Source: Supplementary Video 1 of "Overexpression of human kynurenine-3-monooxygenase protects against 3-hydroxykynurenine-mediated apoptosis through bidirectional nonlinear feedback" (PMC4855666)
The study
KMO converts kynurenine to 3-hydroxykynurenine (3HK), a metabolite that generates free radicals. The authors overexpress human KMO in HEK293 cells and test how this affects their response to added 3HK.

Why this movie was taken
To compare individual cells within one culture. HEK293 cells were transiently transfected with 10His-E2-Crimson-KMO, so the amount of fusion protein varies from cell to cell. Red is E2-Crimson-KMO; green is Annexin-V-FLUOS in the medium, a marker of apoptotic cells; the grey image appears to be transmitted light. The medium contains 500 µM 3HK throughout. Single panel, live confocal imaging with a 63x oil lens at 37 °C, starting about 24 h after transfection. The methods give one image every 3 min for 24 h; the file has 415 frames, with no printed clock or scale bar seen in the frames supplied. The first frame is black. The original pixel size was 147 nm, but the movie may have been rescaled.

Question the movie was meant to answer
How do cells with different levels of red signal behave over time in 3HK, and does green Annexin-V signal appear, when, and in which cells?

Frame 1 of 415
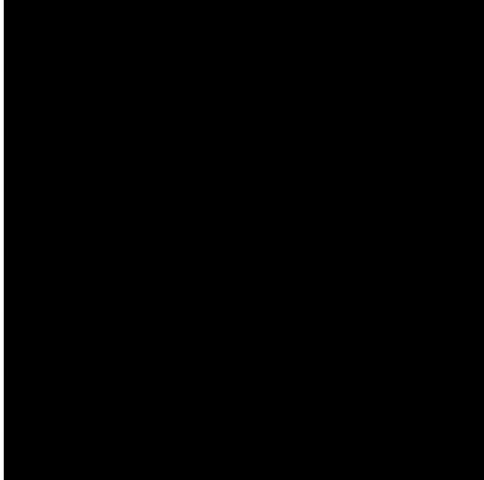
HEK293 cells are human embryonic kidney-derived cells that, from other work, have little KMO of their own. KMO is a flavoprotein of the outer mitochondrial membrane that uses NADPH and oxygen to hydroxylate kynurenine to 3HK. 3HK can enter cells through large neutral amino acid transporters and autoxidises readily, yielding superoxide and hydrogen peroxide, so enough of it can push cells into apoptosis. Transient transfection gives each cell a different dose of plasmid, and E2-Crimson reports how much KMO fusion each one carries.

Because 500 µM 3HK is already in the medium, every cell meets KMO's product whether or not it makes the enzyme. The culture therefore tests whether KMO itself changes tolerance. High KMO could worsen damage by adding more 3HK or oxidants, or could protect through some other effect on the cell; neither is established here yet. Annexin-V binds phosphatidylserine, which healthy cells keep on the inner leaflet of the plasma membrane. Its binding reports exposure during apoptosis, or entry into cells whose membrane has ruptured.

This frame is blank, without even a transmitted-light image, so it says nothing about the cells' state. It cannot be read as absence of KMO or of apoptosis; the baseline must come from the next frames.

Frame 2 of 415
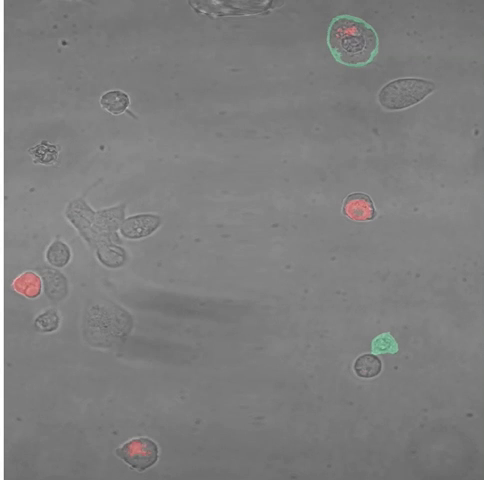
The culture already holds cells at different stages of life and death, so this is the baseline rather than a change since the blank frame. Only four of the cells in view carry detectable KMO, and their doses differ. Two have a modest patch inside the cell, which fits mitochondria clustered near the nucleus. The other two are much fuller, and in the brightest, beside the left-hand group, signal fills nearly the whole cell, perhaps because strong overexpression exceeds mitochondrial targeting or the display saturates.

Annexin-V marks two cells. A large, rounded cell with modest KMO has a continuous rim and a clear interior, so phosphatidylserine is exposed while the membrane still excludes the probe. A small, angular cell without visible KMO is labelled throughout, probably because its membrane has failed. Both began dying before this frame, from 3HK, transfection stress or handling. The two KMO-rich cells are Annexin-negative, but so are most KMO-negative cells, so no protective or harmful effect can be inferred yet.

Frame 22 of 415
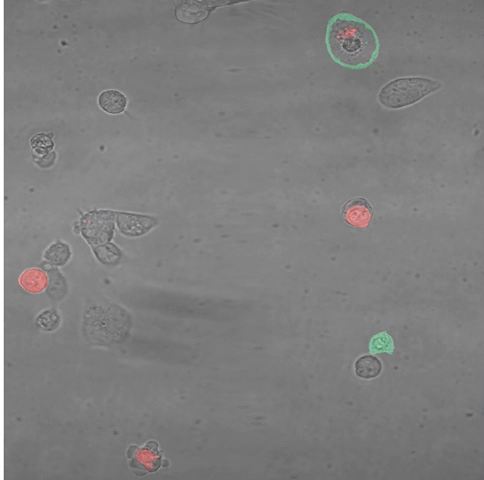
Over about an hour, blebbing breaks out in several cells, mostly without Annexin-V. The KMO-modest cell nearest the lower edge goes early: it loses its pointed attachment and rounds up by frame 3, begins blebbing around frame 7 and is still blebbing now. The already shrunken KMO-negative cell above the left-hand cluster blebs by frame 6 and holds a pale blister from frame 9. A cell cut off by the upper edge blebs from frame 4, and small Annexin-V spots come and go on its margin, so exposure there is local at most. In the cluster, a cell pulls in its protrusion and blebs from frame 17. A faint KMO spot now shows there, so it may be a low expresser rather than KMO-negative.

In apoptosis, caspase-cleaved ROCK1 drives forceful actomyosin contraction and blebbing (PMC8087448). That probably applies here, but blebbing alone can be reversible.

The brightest KMO cell rounds up but stays smooth, and the other KMO-rich cell also remains Annexin-negative. The large Annexin-rimmed cell still excludes the probe from its interior, so its membrane holds. Too few cells are blebbing to link fate to KMO dose.

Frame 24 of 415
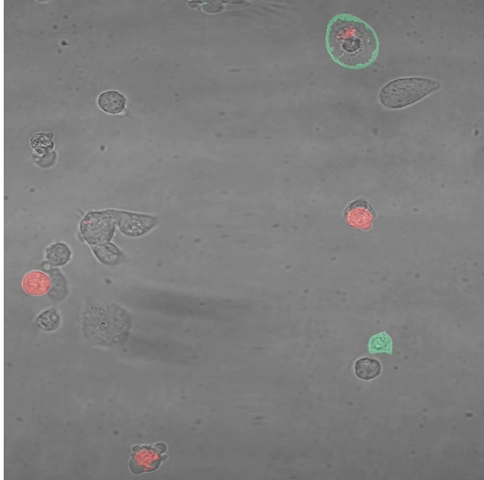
The cells that were already blebbing keep doing so, and no cell changes fate across this gap of about six minutes. The cell cut off by the upper edge has pulled further back, leaving small rounded bulges, while thin retraction fibres still mark where it was attached. A small Annexin-V spot again sits on its margin, like those seen there earlier, so phosphatidylserine exposure in this blebbing cell is at most local; most of the cell is hidden.

In the left-hand cluster, the cell with the faint KMO spot shows fewer blebs and a smoother edge. Its blebs have come and gone between successive views since frame 17, as expected when actin and myosin repeatedly rebuild the cortex beneath each bleb, so one smoother view is ordinary turnover rather than evidence of recovery. The KMO-modest cell near the lower edge keeps reshaping its blebs, still Annexin-negative, so its cortex is probably still contractile. Both KMO-rich cells also remain unlabelled.

The blank frame between these views leaves the order of these changes unresolved.

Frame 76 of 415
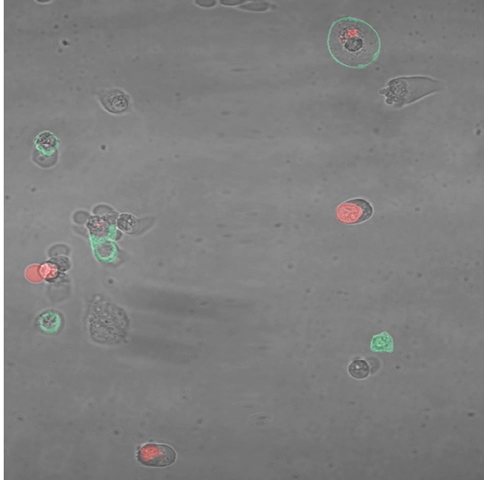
Over about 2.6 hours, apoptosis spreads among cells with little or no visible KMO. Annexin-V first appears as a single spot on the isolated upper-left KMO-negative cell as it blebs (frame 32); the spot stays small and has nearly faded by about frame 64, so this exposure is local. From about frame 44 Annexin-V rims the already shrunken cell above the left-hand cluster. It appears at contacts inside the cluster from frames 53-56 and on the small cell below the brightest KMO cell from frame 59, then surrounds the cluster's lowest cell. The faint-KMO cell there smooths between about frames 38 and 62, then shrinks with large blebs, so that recovery was temporary. Phosphatidylserine exposure thus follows contraction, probably through caspase-activated scramblases.

Several other KMO-negative cells shrink and inflate pale blisters without binding Annexin-V, so damage outruns this marker.

KMO-rich cells remain Annexin-negative, but not all are healthy. Between frames 41 and 59 the brightest condenses beside a smooth, KMO-filled bleb; that even filling suggests much of its E2-Crimson signal is not confined to mitochondria. The KMO-modest lower cell stops blebbing and smooths by frame 44, so its blebbing was reversible. The pattern hints at protection, but numbers remain small.

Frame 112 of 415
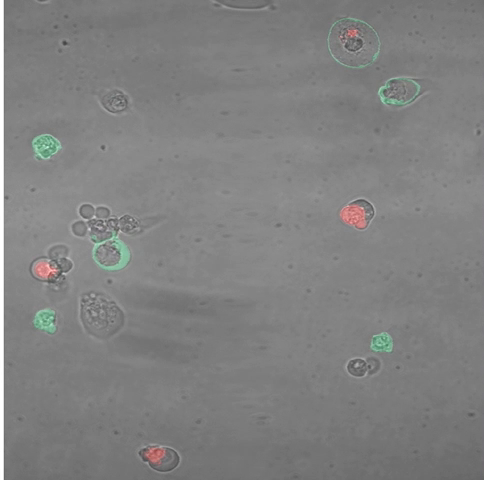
Two KMO-negative cells progress from apoptosis to secondary necrosis. In the one above the left-hand cluster, Annexin-V spreads from the condensed body onto its pale blister by frame 84; there and in the cell below the brightest KMO cell it outlines a swelling membrane until frame 90. The lower of the two collapses by frame 91 and the upper by frame 92, after which both are labelled throughout. Rupture within three to six minutes probably let the probe reach inner-leaflet phosphatidylserine, as dead cells without phagocytes eventually lose membrane integrity. The cluster's lowest cell also swells, its Annexin-V band thickening on one side, perhaps as probe enters. The spindle-shaped KMO-negative cell near the large rimmed one becomes Annexin-positive from frame 85-86, as its tail retracts.

The KMO-rich cells stay Annexin-negative but are stressed. Between frames 82 and 85 the brightest loses its KMO-filled bleb and gains a pale halo around a smaller KMO core, through retraction or leakage of soluble fusion protein. The other KMO-rich cell pushes out a KMO-filled bulge from about frame 100. The lower KMO-modest cell inflates a persistent, KMO-free blister, so its earlier smoothing was only temporary. Absent Annexin-V therefore cannot be equated with protection.

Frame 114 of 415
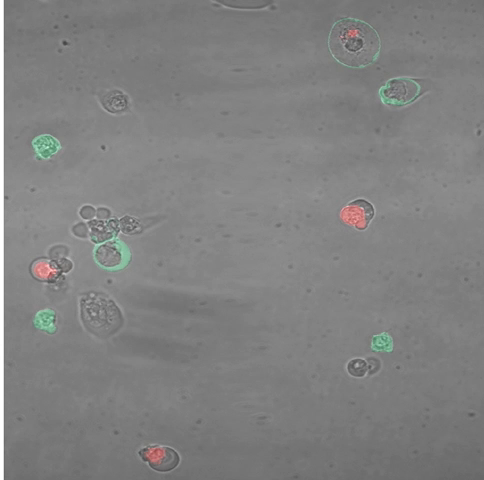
Over about six minutes most cells hold their state, but phosphatidylserine exposure may be spreading within the left-hand cluster. Faint Annexin-V now traces the small rounded body between the cluster's blistered cell and its right-hand neighbour, where before it was mostly limited to the contact with the lowest cell. If it persists, this is probably scrambling of the membrane in a cell that had already contracted. The pale blisters beside it remain unlabelled, so ballooned membrane need not expose phosphatidylserine at the same time as the cell body. The signal is weak, and the blank frame between these views hides how it began.

The lowest cell's thick Annexin-V crescent is unchanged and its granular core still excludes the probe, so labelling has not yet spread through it as it did in the ruptured cells. All the clearly KMO-positive cells keep their earlier Annexin-V status, so this interval adds nothing on protection.

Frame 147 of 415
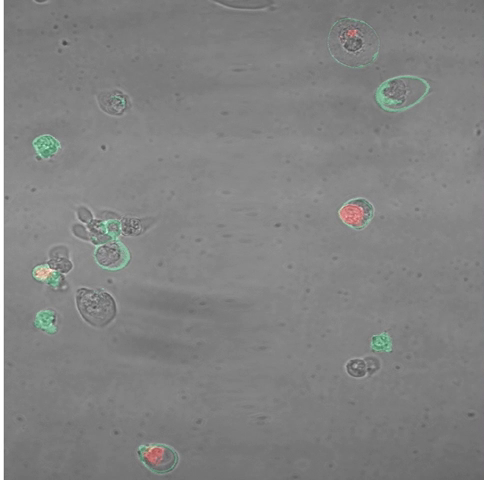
Over about 1.6 hours, apoptosis reaches the KMO-positive cells, so even strong expression has not prevented phosphatidylserine exposure. The KMO-rich cell on the right first pinches its bulge into a small bleb that loses KMO (frames 116-124). From about frames 127-128 Annexin-V then begins to rim both this cell and the lower KMO-modest cell, clearly by frame 136; their KMO-filled interiors largely exclude the probe, so their membranes probably still hold.

The brightest KMO cell goes further. Faint Annexin-V mixes with its core from about frame 126 and labels the neighbouring fragments by about frame 133; between frames 142 and 144 its pale halo collapses, leaving a shrunken, dimmer KMO core overlaid with Annexin-V. That fits a ballooned, already leaky membrane bursting, with possible loss of fusion protein.

KMO-negative cells differ too. The spindle-shaped cell swells inside its Annexin-positive membrane, and the small cluster body's rim persists, confirming exposure. The isolated upper-left cell, whose early local spot had faded, labels anew at frame 147. The large vacuolated cell below the cluster shows only a faint trace at its upper edge, and the lower-right blistered cell stays unlabelled. The earlier hint of protection now supports at most a delay.

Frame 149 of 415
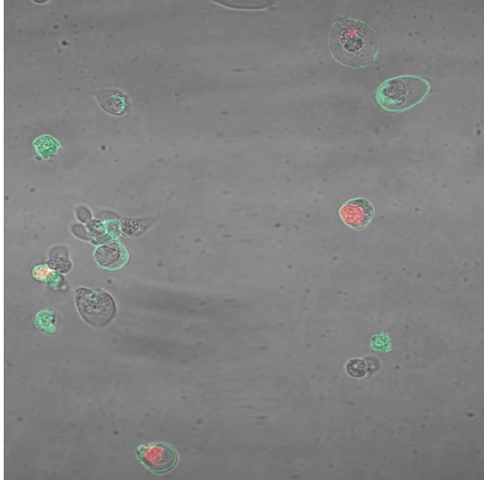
Phosphatidylserine exposure is progressing in cells that had only just begun to label, while most others hold their state over these six minutes or so. In the isolated upper-left KMO-negative cell, Annexin-V strengthens into a crescent along the granular, condensed body, so the renewed labelling at frame 147 is lasting, unlike its earlier faded spot. Its pale, ballooned side stays almost unlabelled. In the left-hand cluster, Annexin-V also spreads slightly over the blistered cell's body but not its blisters, again separating ballooning from exposure; scramblase activity or access to the probe may differ between these regions.

The remnant of the brightest KMO cell gains a little more Annexin-V over its core, as expected if probe is still entering through a failed membrane. The large vacuolated cell's trace has become a small, faint patch at its upper edge, possibly the start of local exposure, but the rest stays unlabelled. The other KMO-positive cells keep their rims and KMO-filled interiors, so this interval shows no new relation between KMO dose and survival.

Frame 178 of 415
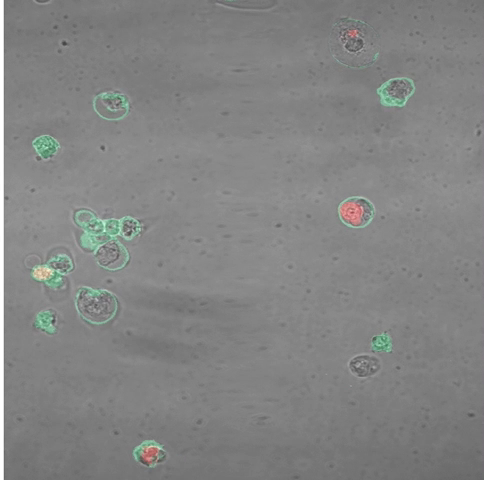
Over about 1.5 hours, phosphatidylserine exposure spreads to most of the remaining KMO-negative cells, and two ballooned cells collapse. The large vacuolated cell's local patch grows into an almost complete Annexin-V rim by frame 178. The cluster's right-hand cell and the KMO-negative neighbour of the brightest KMO remnant label from about frame 173. Annexin-V also reaches the cluster's blisters and the isolated upper-left cell's pale side, so the earlier separation of ballooning from exposure was a delay.

The spindle-derived cell collapses between frames 163 and 168, and the KMO-modest lower cell between 173 and 178. Osmotic swelling probably ruptured their membranes. The lower cell keeps a compact KMO core, as expected if its enzyme is anchored to mitochondria.

The right-hand KMO-rich cell rounds up inside an intact-looking rim. The lower-right KMO-negative cell absorbs its blister and stays unlabelled, so low KMO does not dictate rapid exposure.

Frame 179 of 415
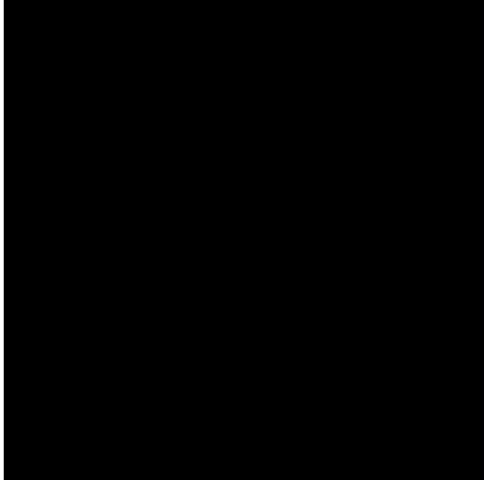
The cells' state cannot be read at this time point: the frame is blank in transmitted light as well as in both fluorescence channels, so this is a gap in the recording, not a loss of KMO or Annexin-V. Phosphatidylserine exposure and KMO content would not vanish from every cell within one 3-minute step.

The last usable view, at frame 178, therefore still stands. Nearly every cell in view had bound Annexin-V, including all the clearly KMO-positive ones, while the lower-right KMO-negative cell remained unlabelled. The right-hand KMO-rich cell and the large vacuolated cell still kept the probe mostly at their rims, so they probably had intact membranes, and the next visible frame will show whether those have held. Nothing here strengthens or weakens the view that KMO at most delays death.

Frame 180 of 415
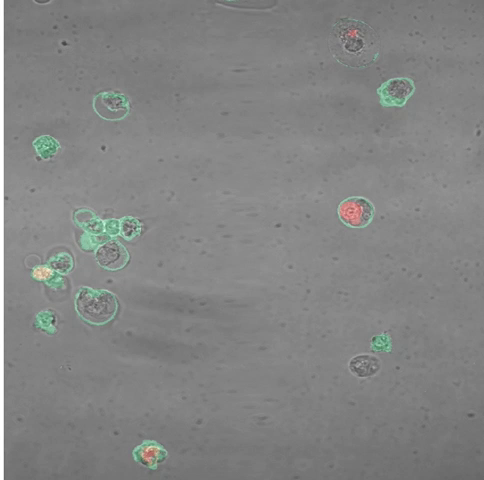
The membranes that seemed intact before the gap have held, and no cell has clearly changed fate in the roughly six minutes since the last usable view. The right-hand KMO-rich cell still has a continuous Annexin-V rim around a KMO-filled body that excludes the probe, so it exposes phosphatidylserine without obvious rupture. The large vacuolated KMO-negative cell likewise keeps the probe at its edge, strongest at the upper indentation. Both remain at a stage that the collapsed, fully labelled cells have already passed.

The large KMO-modest cell dying since the start now has only a thin, broken rim. This is the end of a steady fade since the first hour rather than a sudden break-up: its outline can still be traced, and the small, angular dead cell has also lost Annexin-V gradually. Bleaching or slow loss of bound probe is therefore more likely than membrane fragmenting. Its small KMO core persists, also dimmer.

The lower-right KMO-negative cell remains unlabelled, while Annexin-V overlaps KMO throughout the brightest cell's remnant. KMO dose therefore still does not sort survivors from dying cells.

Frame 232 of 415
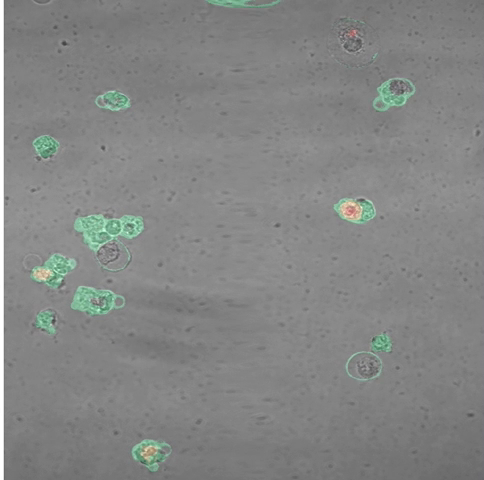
Secondary necrosis sweeps through the culture over about 2.6 hours, as one Annexin-positive cell after another balloons and bursts. The first blister of the cluster's faint-KMO cell collapses by frame 193, the right-hand KMO-rich cell at 195, the brightest remnant's KMO-negative neighbour by 203, the large vacuolated cell and a second cluster blister by 213, the cluster's right-hand cell by 218 and the isolated upper-left cell by 223. Swelling is gradual but collapse falls between successive views, as expected if failing ion pumps let in water until the membrane tears, although rupture can also be an active, NINJ1-dependent step (PMC10307626). Annexin-V then usually spreads inward over an hour or less, probably binding phosphatidylserine on internal membranes.

The KMO-rich cell keeps a KMO core, only slowly overlaid with Annexin-V, consistent with membrane-anchored enzyme. It and the vacuolated KMO-negative cell each took a little over three hours from clear labelling to collapse, so high KMO did not visibly slow this step. The lower-right KMO-negative cell swells and gains a rim only from frame 222, later than every clearly KMO-positive cell. The cell cut off by the upper edge also labels increasingly through this interval. The cluster's lowest cell still excludes the probe from its core.

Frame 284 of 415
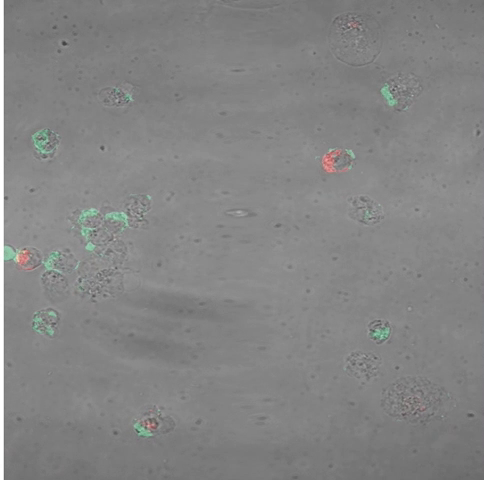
Over about 2.6 hours, the culture passes from secondary necrosis into disintegration. The lower-right KMO-negative cell bursts within one step (frames 232-233). The large vacuolated cell swells again at about 244-249, then becomes a granular ghost, and the cluster's lowest cell, long probe-excluding, follows by about 267.

From about frame 238 Annexin-V fades on nearly every labelled body together, including cells that ruptured hours earlier, and by the end covers less than a third of its peak area. That shared onset suggests a change acting on the whole field, such as a focus shift, a disturbance of the medium or loss of probe, more than each cell shedding membrane on its own schedule. It is not recovery. Several remnants also shift then, and a large cell with scattered KMO, already falling apart, enters at the lower right from frame 243. One structure does the opposite: the pale vesicle beside the brightest KMO remnant becomes evenly Annexin-labelled between frames 241 and 244, for reasons not clear here.

KMO outlasts Annexin-V in both KMO-rich remnants. The right-hand one separates from a KMO-negative body, possibly a second cell within what I treated as one, and drifts off with KMO arranged around a clear centre, perhaps the nucleus. That fits organelle-anchored enzyme, but persisting protein is not survival.

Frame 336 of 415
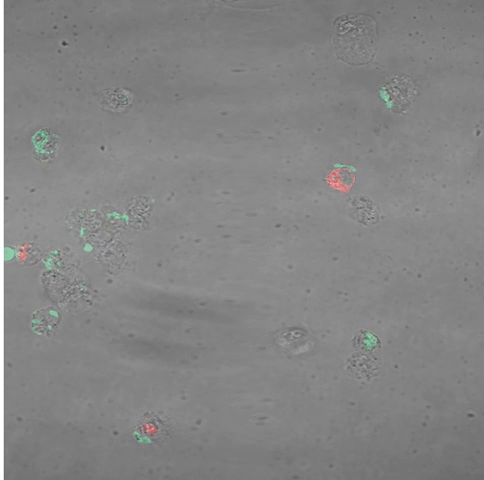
The dead culture keeps falling apart over about 2.6 hours, with no sign of recovery. The right-hand KMO-rich remnant drifts away from the other cells, accelerates after about frame 310, loses visible KMO as it blurs and slips out of view by about 316. A body with the same KMO shell and Annexin-V cap reappears near the middle of the field at 318 and settles by about 324 beside the granular KMO-negative body. This is probably the same remnant carried back, though the return itself is not seen. Such fast displacement without visible protrusions, while other ghosts also enter and leave, points to passive carriage of detached bodies, not migration. The body keeps its KMO shell around a clear, probably nuclear centre, as expected if KMO remains tied to perinuclear mitochondria.

KMO does not persist everywhere: the small spot in the large cell that was dying at the start fades from view by about frame 312. Breakdown, leakage or a focus shift could explain this; bleaching would reach its weak signal first. The lower KMO-modest remnant keeps its core while its pale blister disperses. Annexin-V shrinks further to patches in the cluster and is almost lost from the isolated upper-left cell, through a focus shift, probe loss or shedding of labelled membrane. Because every body is already a remnant, retained KMO now reports protein persistence, not tolerance of 3HK.

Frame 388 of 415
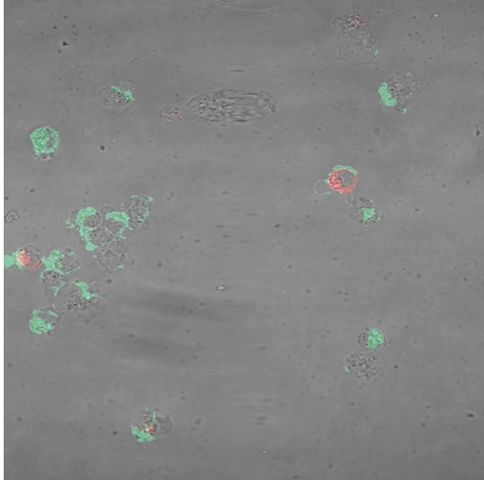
No cell recovers over these 2.6 hours; what returns is Annexin-V signal on bodies that are already dead. It builds from about frame 350, first on the granular mass below the cluster, then on the isolated upper-left remnant and the KMO-rich remnant's neighbour by about 371-379. The rise is continuous and accelerates across most remnants, nearly tripling the labelled area by frame 388. Slow probe access to phosphatidylserine on internal membranes could contribute, but a field-wide rise with altered cell outlines suggests a gradual focus drift.

KMO supports that: the spot in the large cell dying from the start is visible again from about frame 387, so its earlier fading was not full protein loss, and the earlier field-wide fall in Annexin-V was probably partly focal too. A large granular ghost drifts in and comes to rest among the upper cells by about frame 377, with faint KMO at one end from about 386. The right-hand remnant keeps its KMO shell, now beside an empty, KMO-free vesicle with a partial Annexin-V edge, as expected if the enzyme stays organelle-bound. Retained KMO still does not indicate survival.

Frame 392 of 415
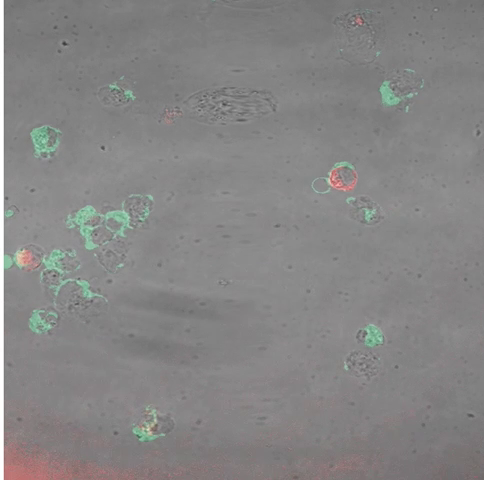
No remnant recovers over these 12 minutes or so; the dead membranes simply show more of their phosphatidylserine, probably because focus is still drifting. Annexin-V sharpens stepwise into an arc over the ghost below the cluster and extends around the cluster's right-hand body. KMO changes at the same time, brightening in the large cell that was dying from the start while the lower remnant's compact core becomes fragmented and overlaps Annexin-V. Joint changes in both markers and in cell outlines favour a new optical plane over fresh scrambling or new protein.

The KMO-free vesicle beside the right-hand remnant now carries a thin, nearly complete Annexin-V rim around a clear interior. That fits a plasma-membrane bleb, while KMO stays in the organelle-rich body.

A diffuse signal in the KMO channel spreads from the lower edge from about frame 390, without any cell outline. It is probably background or out-of-focus light, and cannot be read as KMO expression or release.

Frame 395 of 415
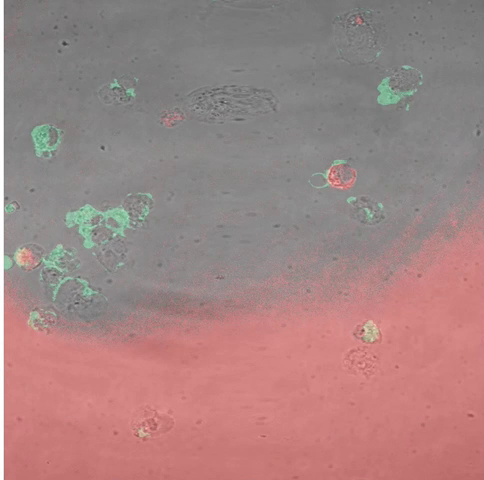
The dead cells keep their positions and overall form over these nine minutes or so, with no recovery and no clear new KMO expression. The diffuse KMO-channel signal now advances from the lower edge as a broad arc across nearly half the view, crossing remnants and cell-free areas alike. It does not radiate from any KMO-rich body, and protein released from so few cells should dilute rather than fill the medium with a sharp front, so the earlier reading as background is strengthened. Scattered light at a moving liquid surface as medium evaporates is one possibility; coloured 3HK oxidation products are another, less likely given the front.

As it passes, Annexin-V seems to fade on the lower KMO remnant and the lower-right bodies, probably through masking in the overlay, not loss of phosphatidylserine. Beyond the front, the right-hand remnant keeps its KMO shell and Annexin-rimmed vesicle. KMO and Annexin-V cannot be compared reliably in the overtaken bodies.

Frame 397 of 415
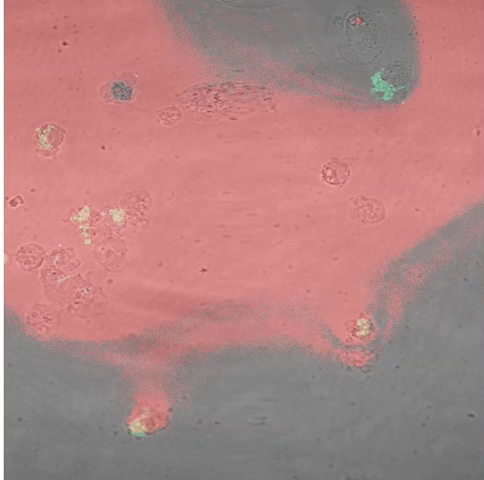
The dead culture is probably drying out, and no remnant shows recovery or new KMO expression. Over about six minutes the diffuse KMO-channel signal sweeps over most remnants and then clears from the lower edge. Its trailing boundary bends sharply to meet the lower KMO remnant and the lower-right bodies, while a clear pocket narrows around the upper-right cells. Released KMO should not make edges that hook onto single cells, whereas a thinning liquid film would be held up by capillarity at each body. The signal is therefore probably laser light reflected from the falling liquid surface, which strengthens the evaporation reading.

Within the pocket, the large early-dying cell keeps its KMO spot and its neighbour keeps an Annexin-V patch, though with less rim. The right-hand remnant's KMO shell and Annexin-V-rimmed vesicle can no longer be distinguished, whether masked or disrupted. The lower-right body looks compressed, perhaps by surface tension. Such changes reflect drying, not 3HK toxicity.

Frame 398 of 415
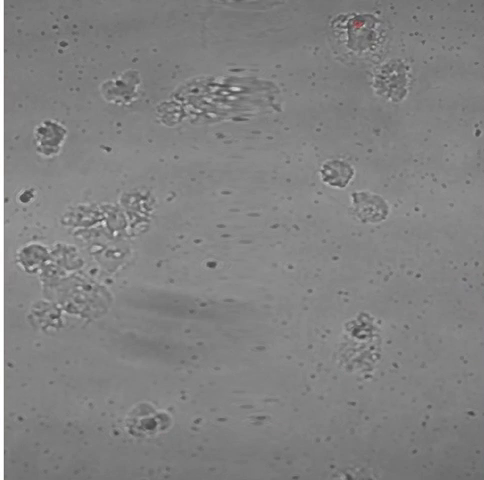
The dead remnants lose nearly all detectable marker signal within one 3-minute step, too fast and too uniform for gradual breakdown of KMO or slow shedding of phosphatidylserine-bearing membrane. The diffuse KMO-channel signal has gone too, so masking cannot explain why Annexin-V is now absent everywhere, even from the upper-right neighbour that was outside the front. KMO remains visible only as the spot in the large early-dying cell, and the lower remnant shows none.

The bodies themselves are still there, with sharper granular texture and many small particles now resolved around them. A passing liquid surface could have changed the optical plane and the cells' surroundings, dimmed fluorescein as its water was lost, or stripped bound probe. These cannot be separated here, nor can an acquisition change be excluded. Rounded lobes persist on the lower remnant, so complete drying is not shown. The lower-right body now looks loose and granular, so its earlier compression was apparent or temporary. Missing KMO and Annexin-V therefore say nothing about 3HK tolerance.

